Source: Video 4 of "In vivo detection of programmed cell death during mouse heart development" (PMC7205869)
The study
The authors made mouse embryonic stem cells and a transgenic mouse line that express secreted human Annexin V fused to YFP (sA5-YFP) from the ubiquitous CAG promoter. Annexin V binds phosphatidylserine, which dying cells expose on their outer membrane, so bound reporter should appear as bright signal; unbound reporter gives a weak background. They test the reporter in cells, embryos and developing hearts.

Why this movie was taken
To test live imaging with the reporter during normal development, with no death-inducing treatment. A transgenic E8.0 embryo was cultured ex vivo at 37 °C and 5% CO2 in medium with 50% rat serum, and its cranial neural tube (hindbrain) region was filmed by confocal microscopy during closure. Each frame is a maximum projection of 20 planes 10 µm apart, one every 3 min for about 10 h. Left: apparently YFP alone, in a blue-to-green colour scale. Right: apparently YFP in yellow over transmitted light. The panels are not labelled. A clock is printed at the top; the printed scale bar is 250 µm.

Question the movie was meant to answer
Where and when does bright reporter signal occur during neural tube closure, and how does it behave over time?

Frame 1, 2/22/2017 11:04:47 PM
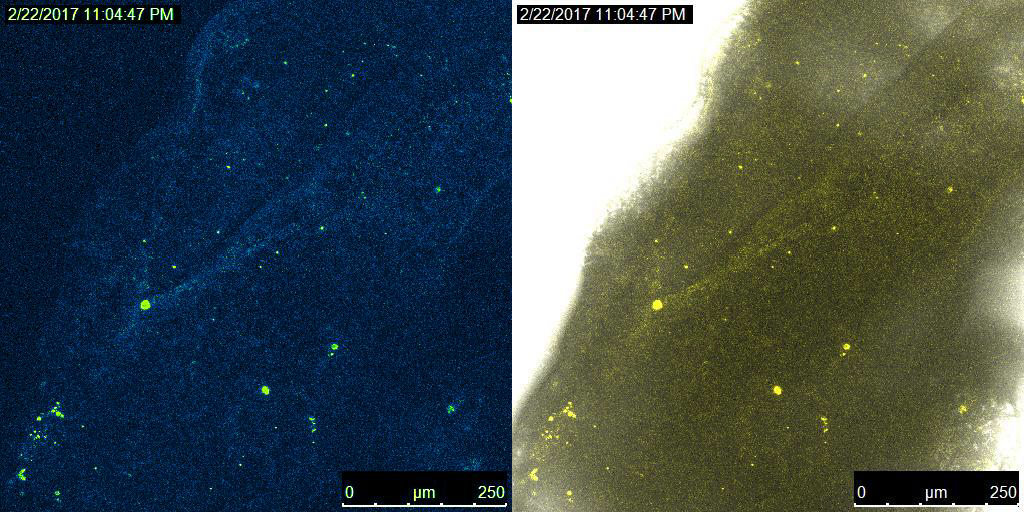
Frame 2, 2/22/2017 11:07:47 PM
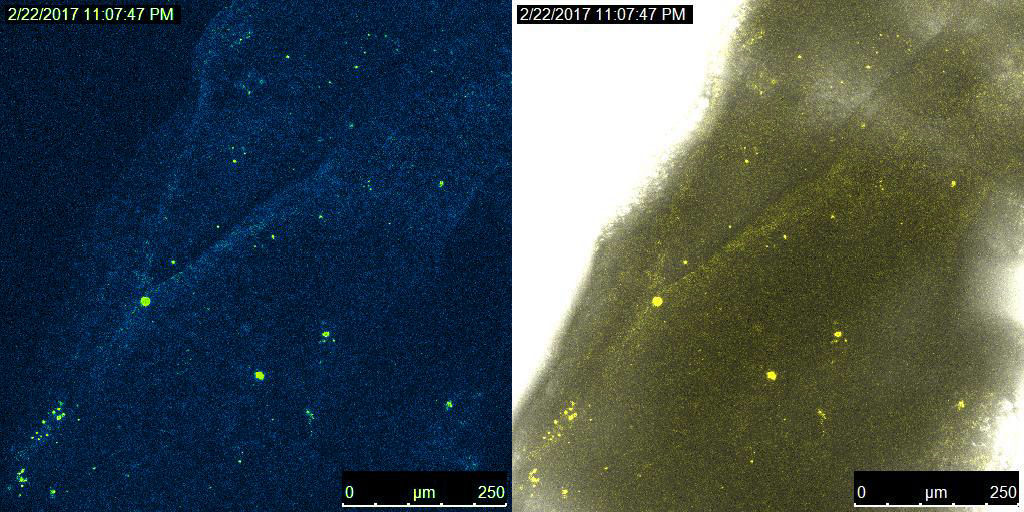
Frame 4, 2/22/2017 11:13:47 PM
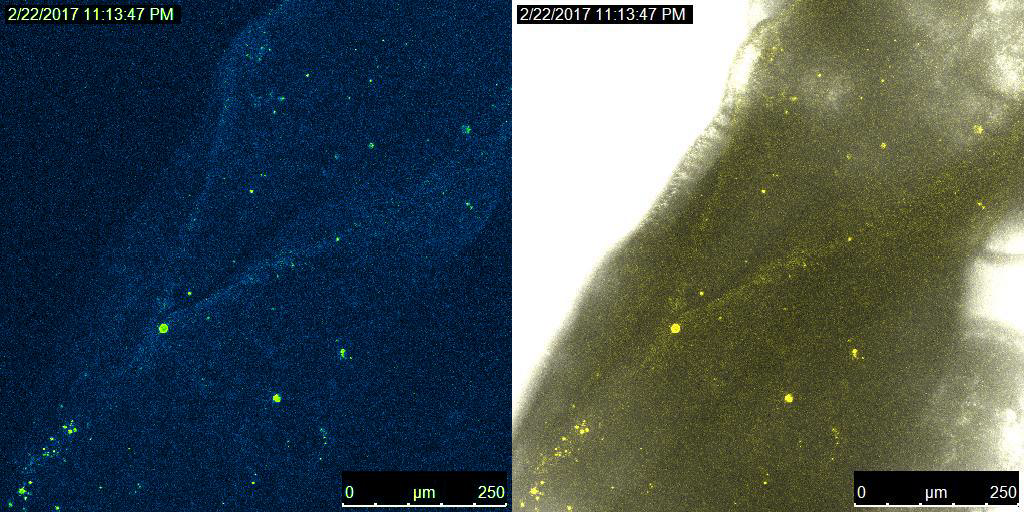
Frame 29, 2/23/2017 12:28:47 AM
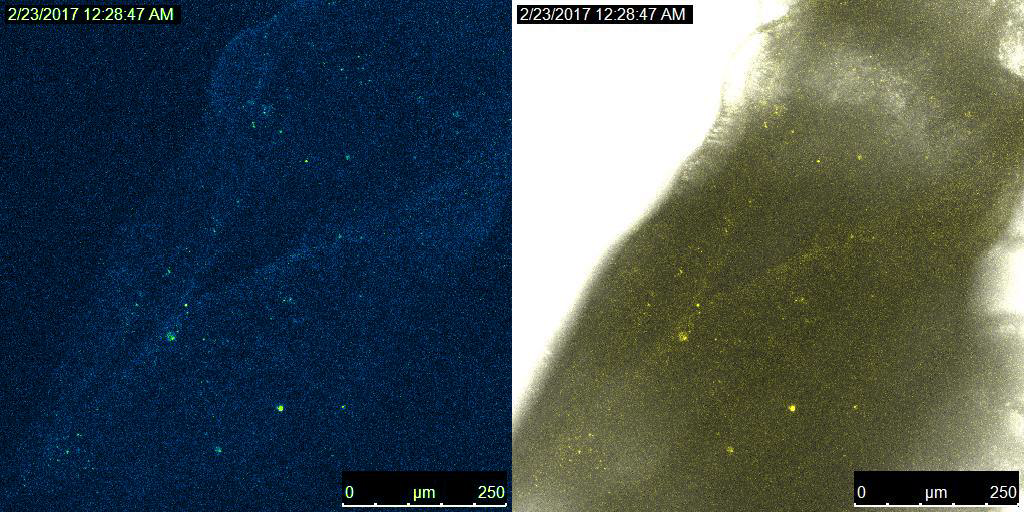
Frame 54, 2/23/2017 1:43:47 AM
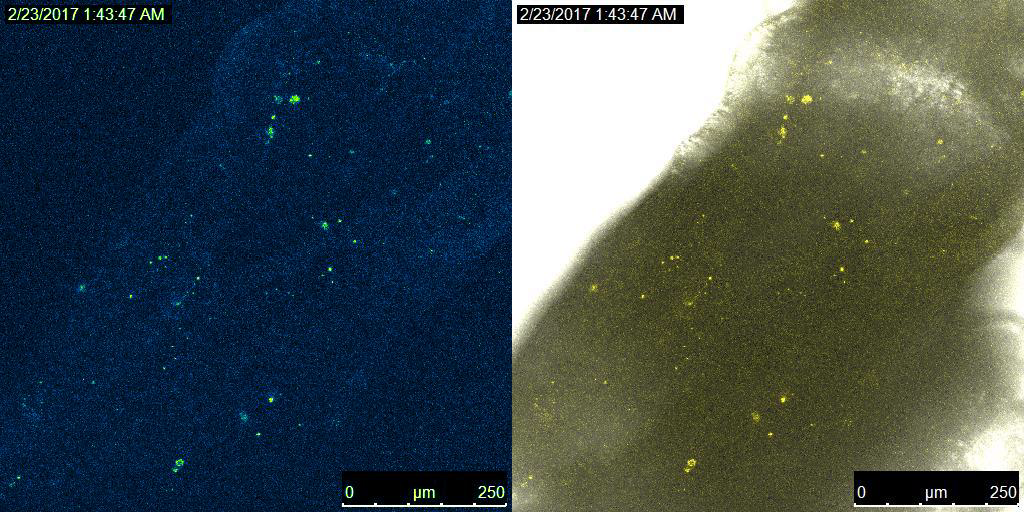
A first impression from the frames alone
Continuous weak reporter bands trace the living fold margins before and during apparent zippering. Seen: two continuous faint bands follow the fold margins and meet at the fork. They are not chains of separate corpses, and they weaken over about 2-3 h while the corpses keep their own time courses. The background predicts only diffuse unbound reporter plus bright dying cells. Known: living cells can expose phosphatidylserine transiently in some settings, including some cell-fusion events. Inference: margin cells, where surface ectoderm meets neuroepithelium and neural crest forms, may expose low phosphatidylserine or shed vesicles as they become ready to adhere. Simpler options are reporter trapped in matrix between the two epithelia, thicker or overlapping tissue in the maximum projection, or higher CAG-driven secretion there.

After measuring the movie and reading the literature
Faint glow along closing neural folds
In one film of a mouse embryo closing its hindbrain, the edges of the neural folds glow faintly with a cell-death reporter and then fade largely along with the whole tissue; the film cannot show whether this is background light from folded tissue or a weak signal from living cells.

The question is whether faint bands along the closing hindbrain folds show living margin cells exposing phosphatidylserine, the lipid annexin V binds. The deciding tests cannot be run: there are no single planes, non-binding reporter, membrane reference or viability marker. One edge test that could be run came out partly against my own optical reading.

The bands are real image signal in one embryo. Both fold edges and the seam behind the fork, three of three structures, stand above neighbouring tissue in early frames. The lower band starts about 2.5 times as far above the medium as its flank. It is continuous in three of three windows through frame 24, while 15 searches in plain tissue find almost nothing. The yellow panel agrees. The bands then weaken over about three hours.

Much of this fading is shared. At frame 60 the lower band keeps 0.44 of its starting signal, the upper band 0.53, a rounded rim further forward 0.61 and plain tissue 0.57. The lower band therefore fades more than tissue, after first brightening slightly. Bright cells present at the start also dim.

I first used the rounded rim as a control away from the fork. It looks continuous with the upper fold margin, so I withdraw that use. Three other tissue edges, each in three windows, have no comparable bright rim. The glow therefore favours the fold margin over tissue edges in general. Those edges may slope gently or lie out of focus; that is untested.

My leading reading, at about 50%, remains that general reporter and autofluorescence look brighter where a sharply folded, double epithelium lies near the lens in a thick maximum projection. Shared fading and the absence of any onset at contact favour it. The edge test and the lower band's additional fading speak against it, and simulated uniform fading lowered the band-to-tissue ratio steadily in only one of six assumed geometries. Pooled reporter and higher expression or autofluorescence in margin cells are each somewhat under 20%. Exposure by living cells is about 10%: possible, not shown.

The source paper shows the bands faintly in Fig. 3c without comment, discusses only discrete dying cells, and reports unbound-reporter background. It states n = 3 but gives one film, and neither other film opened shows a closing fold. A study of the same closing region describes boundary cells, convoluted edges and nearby apoptosis, with no annexin signal in the passages I read. My searches found no report of phosphatidylserine exposure on living fold margins, which is weak evidence of absence. What is left is a measured, margin-located brightness of unknown cause.

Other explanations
1) Reporter pooled in matrix or in a groove, about 18%. For: the seam behind the fork is raised (41-47 against about 20). Against: free margins are equally bright and the open gap is dark (31 images). No matrix marker.
2) Higher expression or autofluorescence in margin cells, about 17%. For: signal is confined to the margin while other edges lack it. No tissue-resolved control; CAG is described as ubiquitous.
3) Low phosphatidylserine exposure or vesicles on living margin cells, about 10%. For: margin location and the extra fading of 1 of 2 bands. Against: no onset at contact, the margin far from the fork is as bright, and the fading is mostly shared with tissue. No viability or binding control.
4) Blurred debris of dying cells, about 5%. For: apoptosis at ridge and midline. Against: every sampled column of the lower band is raised through frame 24 after median filtering.
Noise or colour-table artefact: rejected.

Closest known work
Nearest opened: PMC7205869, the source. Same film; bands visible in Fig. 3c, not discussed; unbound-reporter background reported.
PMC6069860 (opened in passages): live imaging of hindbrain neuropore closure, with chain-like boundary cells on the ridges, convoluted edges, a midline groove and apoptosis there. Same place and tissue; no annexin or phosphatidylserine signal in the passages returned.
Abstracts only: PMC12312182 (non-apoptotic phosphatidylserine exposure and annexin A5 in osteoclast fusion; cell-cell fusion instead of epithelial adhesion), PMC4846376 (protrusions at neural fold tips), PMC8394350 (zebrafish secreted annexin-5-YFP).
Left as new: only the measured faint margin band and its time course in one embryo. The searches found no paper on phosphatidylserine exposure by living neural fold margins.

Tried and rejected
Colour-table artefact: rejected, the yellow channel agrees. False line from the ridge search: rejected with null strips and with separate frames for path and measurement. Polynomial-fit fading: exaggerated late by a poor fit; replaced by path tracking. Rounded rim as a control away from the folds: withdrawn, it appears continuous with the upper margin. Any tissue edge looks bright: not supported, 0 of 3 other edges. Uniform bleaching as complete cause: not settled. Registration found almost no shift and was not relied on; transmitted light was too dark at the folds to correct thickness.

